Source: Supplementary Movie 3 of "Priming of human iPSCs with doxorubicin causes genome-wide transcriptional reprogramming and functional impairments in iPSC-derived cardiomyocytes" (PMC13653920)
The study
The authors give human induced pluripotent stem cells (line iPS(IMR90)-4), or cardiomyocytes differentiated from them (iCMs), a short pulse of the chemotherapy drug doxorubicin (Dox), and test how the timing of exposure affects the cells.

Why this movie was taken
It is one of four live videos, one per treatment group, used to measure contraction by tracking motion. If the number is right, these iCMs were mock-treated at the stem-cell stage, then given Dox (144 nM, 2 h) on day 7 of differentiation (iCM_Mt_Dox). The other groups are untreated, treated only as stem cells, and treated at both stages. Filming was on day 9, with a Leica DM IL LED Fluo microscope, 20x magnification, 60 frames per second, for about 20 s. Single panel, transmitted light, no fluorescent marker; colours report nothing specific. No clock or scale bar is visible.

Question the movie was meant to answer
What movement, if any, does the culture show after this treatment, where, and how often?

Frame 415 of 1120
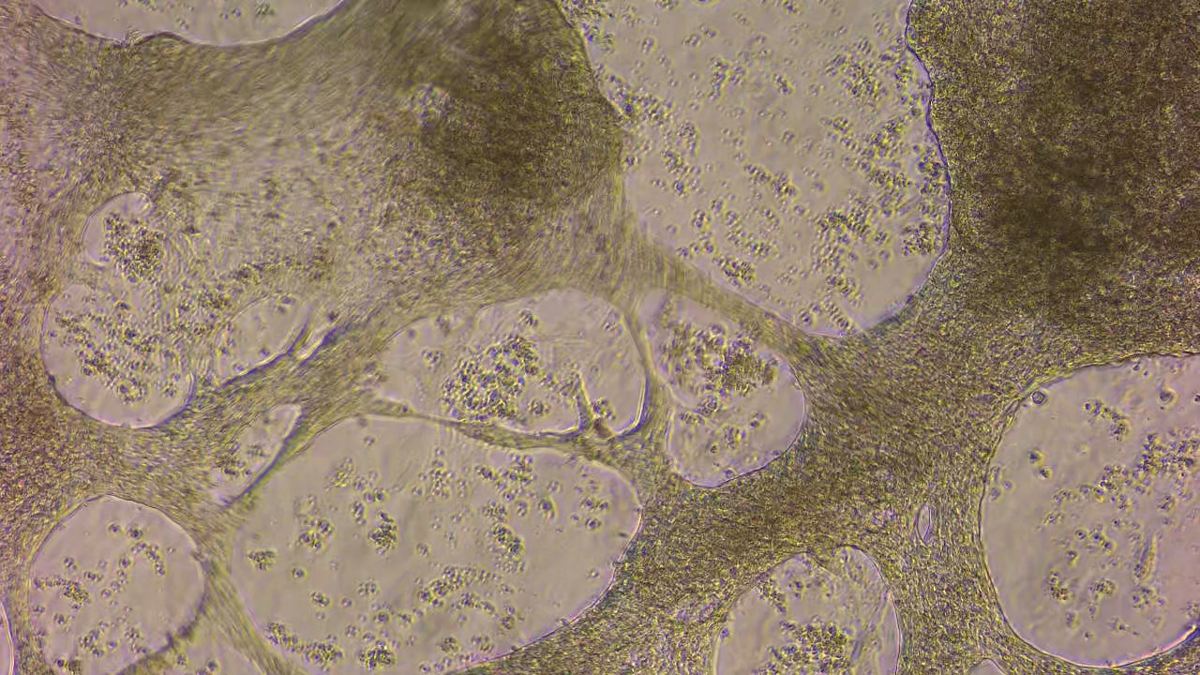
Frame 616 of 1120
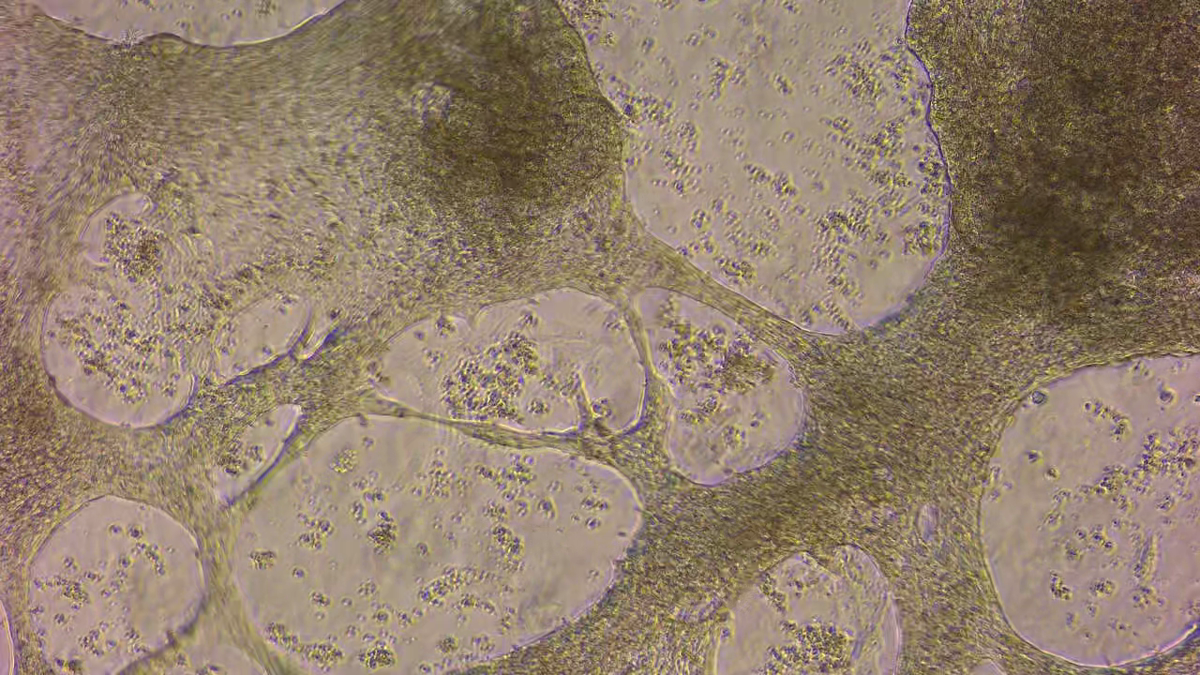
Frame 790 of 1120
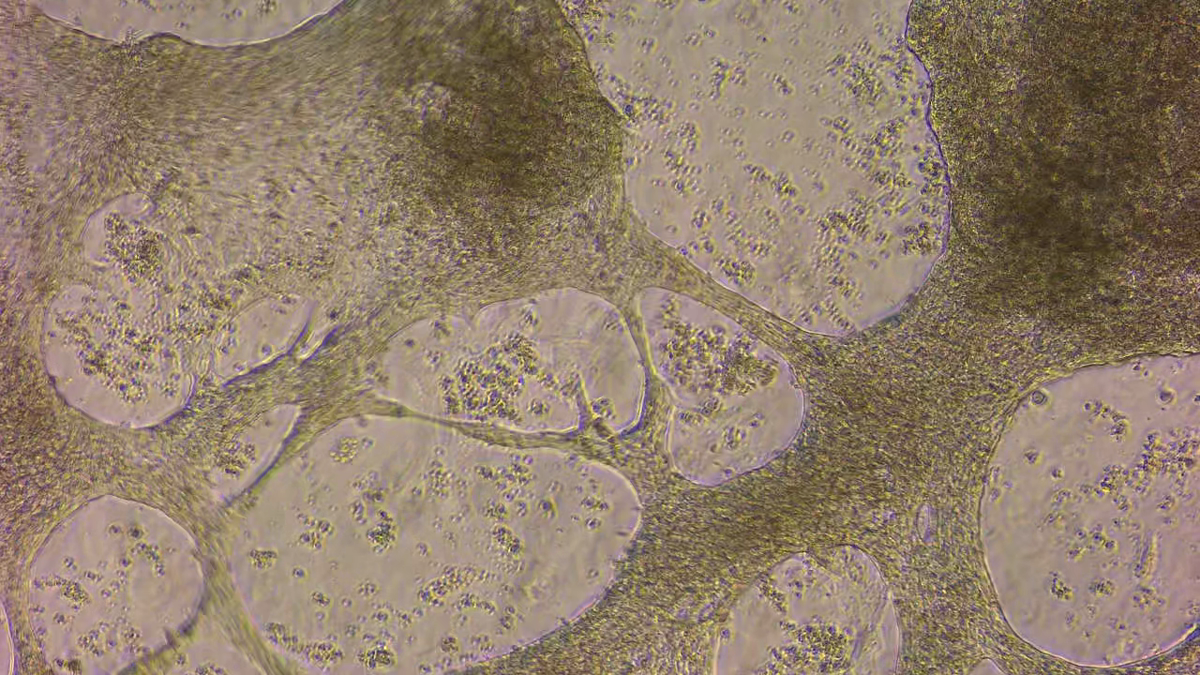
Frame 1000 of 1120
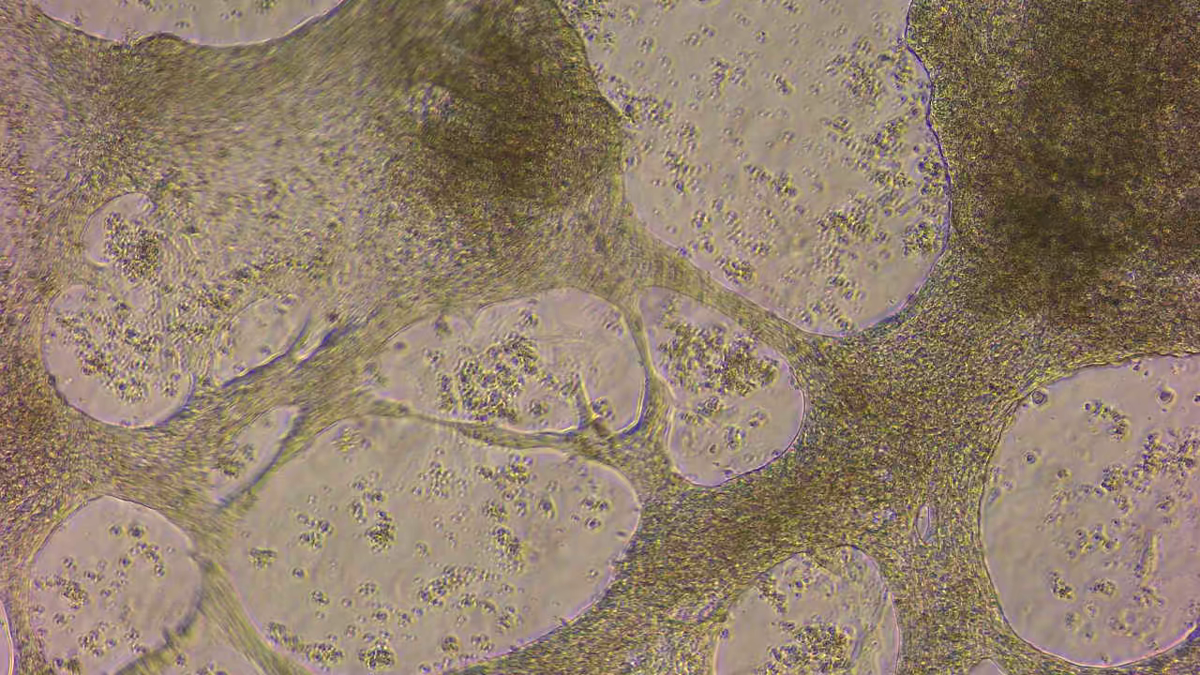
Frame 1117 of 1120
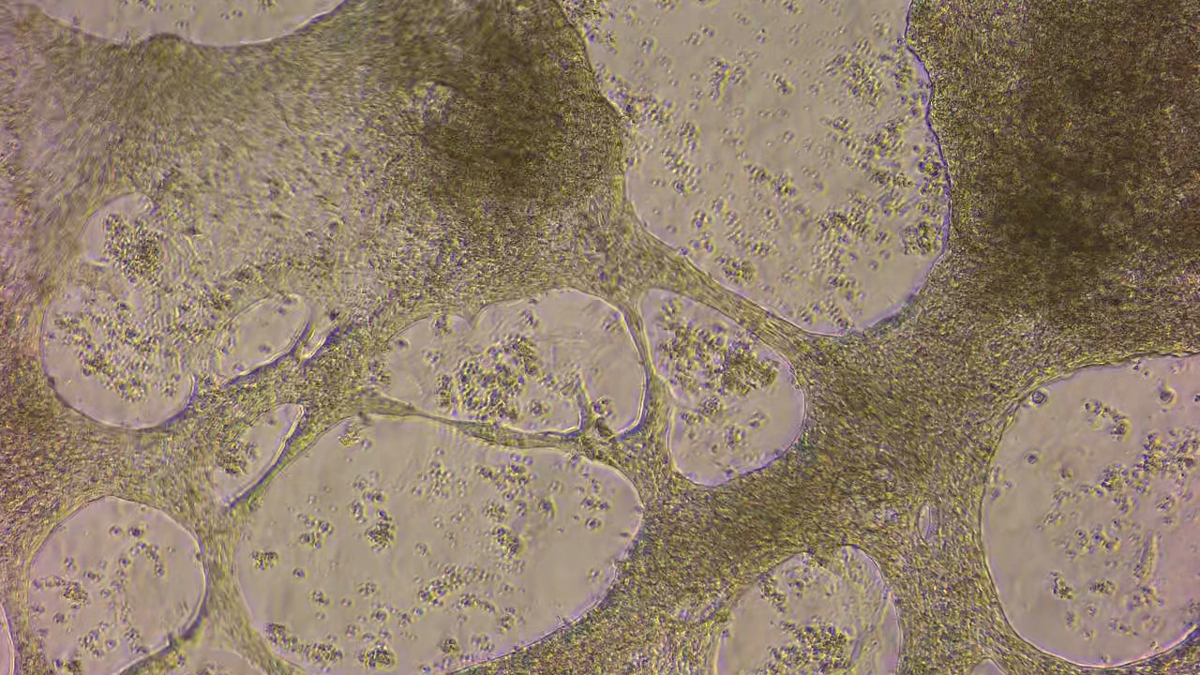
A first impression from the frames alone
Missed beats may be Wenckebach-type block, not random failure. By the noted counts, the upper-left tissue fails on beats 10, 13 and 17, so the later misses end groups of three and four beats. The delay seems to grow before at least one miss. About 33 frames after the sweep at 583, the first after a miss, the upper-left tissue is already lifted and fairly sharp (frame 616). About 41 frames after the next sweep it is still smearing (frame 670), and the beat after that is missed. The same lengthening may occur from frame 1000 (nearly lifted, about +39) to 1053 (still smearing, about +42). The interval before a beat does not explain failure on its own: the very short interval 583 to 629 was followed, while the longer 629 to 685 was not. Delay that builds until a beat drops and then resets is known from the AV node and from narrow cardiac tissue near its conduction limit. Against it, the sweep at 1011 came very soon after the previous slide yet was followed, and frame 511 shows motion early before the first miss. Images arrive only about every 8 frames, so this remains a hypothesis.

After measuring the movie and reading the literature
Some heart-cell tissue skips beats its neighbour makes
In one film of beating human heart cells, one patch of tissue stays nearly still in 3 of 20 beats that its neighbour makes; the full delay does not build up before a skip as proposed, and hints of a heart-block-like delay pattern in the last stretch are finer than the picture rate and unproven.

The reader's central prediction fails in the form it was stated. Delay from the junction to the upper-left tissue does not grow before a skipped beat: 38.4, 45.6 and 42.1 file frames against a mean of 41.1, and in 0 of 16 analysis variants was it significant.

The skipped beats are real. Motion appears at the right-hand junction, then in the lower-left branch and ribbon, then in the upper-left sheet. The junction beat 20 times and the upper-left 17, missing beats 10, 13 and 17. Averaged over the three misses, upper-left peak speed fell to 0.26 while the lower-left moved as usual. That a beat was electrically blocked between branch and sheet is inferred from motion.

Part of the idea survives in weaker form. When only the last segment, lower-left to upper-left, is timed, the three beats after a miss have the three shortest delays of 17 (10.9, 14.6, 11.1), and 11 of 13 steps within runs are upward. This resembles conduction that recovers with rest. I chose the segment after seeing the data. The post-miss effect holds in 12 of 16 non-independent variants and the pre-miss effect in 12 of 16; in narrow windows one or two of the three post-miss beats are not short. A left-edge reference gives mixed order. The delay before miss 13 (17.5) was exceeded before two beats that were conducted. Most differences are smaller than one image (about eight file frames).

Recovery time does not decide failure: the blocked beats came after 36.5-39.1 frames, yet seven conducted beats came at 39.1 or less, five of them below 36.5. A faster contraction after rest, or altered pull between tissues, could also produce short delays.

Of three other movies, one clearly lacks skips at 12 of 12 sites; two contain weak or missing peaks at some sites that I did not resolve. They are different fields, so nothing can be said about doxorubicin.

The paper passages read report only beat frequency. Supplementary Figure 10C plots one point; seven of its late peaks match the lower-left tissue here, which never skips. Figure 9's image was not available to open.

The nearest paper opened describes intermittent following, with a Wenckebach-like delay in at least one preparation, for iPSC tissue grafted on rabbit heart. What remains new is a small one: local failure in 3 of 20 beats inside one continuous culture. Voltage or calcium imaging at true high frame rate, with stepped pacing, would decide.

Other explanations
1. Irregular failure at a marginal border, no progressive delay (about 45%). For: junction-UL delay flat before misses; recovery time does not separate misses; 3 events; long delays also precede conducted beats. Against: LL-UL order in the runs, 11 of 13 steps up.
2. Faster UL upstroke after rest rather than faster conduction into UL (about 30% as contributor to short post-miss delays). For: UL rises within one image at 609-615 and near 998; narrow windows weaken the effect. Against: left and central UL sites agree.
3. Mechanical contamination of LL timing by UL pull or its absence (about 30% as contributor). For: LL-site spread is largest on key beats; left-edge site gives mixed order. Not excluded.
4. UL as a loosely entrained oscillator (about 10%). For: such cells beat spontaneously (paper). Against: 0 UL beats in 3 pauses; 17 of 17 follow LL.
5. Sampling artefact. Missed beats: excluded, each spans several distinct images. Delay differences: no correlation of junction-LL delay with image phase (0.00, 0.05), but capture jitter is unknown and not excluded.
6. Doxorubicin effect: cannot tell, one film per group.

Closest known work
Nearest, PMC12477673 (opened, passages): human iPSC-derived engineered tissue implanted in rabbit heart follows it intermittently, mostly 2:1 to 4:1, and at least one preparation showed a Wenckebach-like progressively increasing coupling delay. Same: intermittent following, possible growing delay. Differs: graft and host without evidence of gap junctions, calcium readout, no Dox. What is left as new: only the setting, a local 3-of-20 failure inside one continuous culture, seen in label-free film.
PMC4217357 (opened, passages): tissue expansion is prone to block by source-sink mismatch; a candidate mechanism, not tested here.
PMC12900431 (opened, passages): phase resetting and locking in iPSC-cardiomyocyte spheroids; an oscillator, not a border.
PMC5644204 (opened, no keyword match).
PMC11604727 (not opened, abstract): group beating in frog heart, Luciani 1873; classical.
Nine searches, titles and abstracts only, found no report of this in Dox-treated culture; that is not proof of absence.

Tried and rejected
Whole-path delay growing before misses: rejected (p=0.33 main, 0 of 16 variants). Failure set by short recovery: rejected (7 conducted beats at or below the longest blocked recovery). Threshold-crossing onsets: same 3 misses, replaced by template fits that allow for blur. Aliasing of junction-LL delay with image phase: no correlation. Left-edge site as reference: mixed order, does not support the pattern. First robustness run crashed, redone in a check. Not run: group-trend test without post-miss beats or across variants; resolving weak sites in other2 and other4; no analysis calls remained.

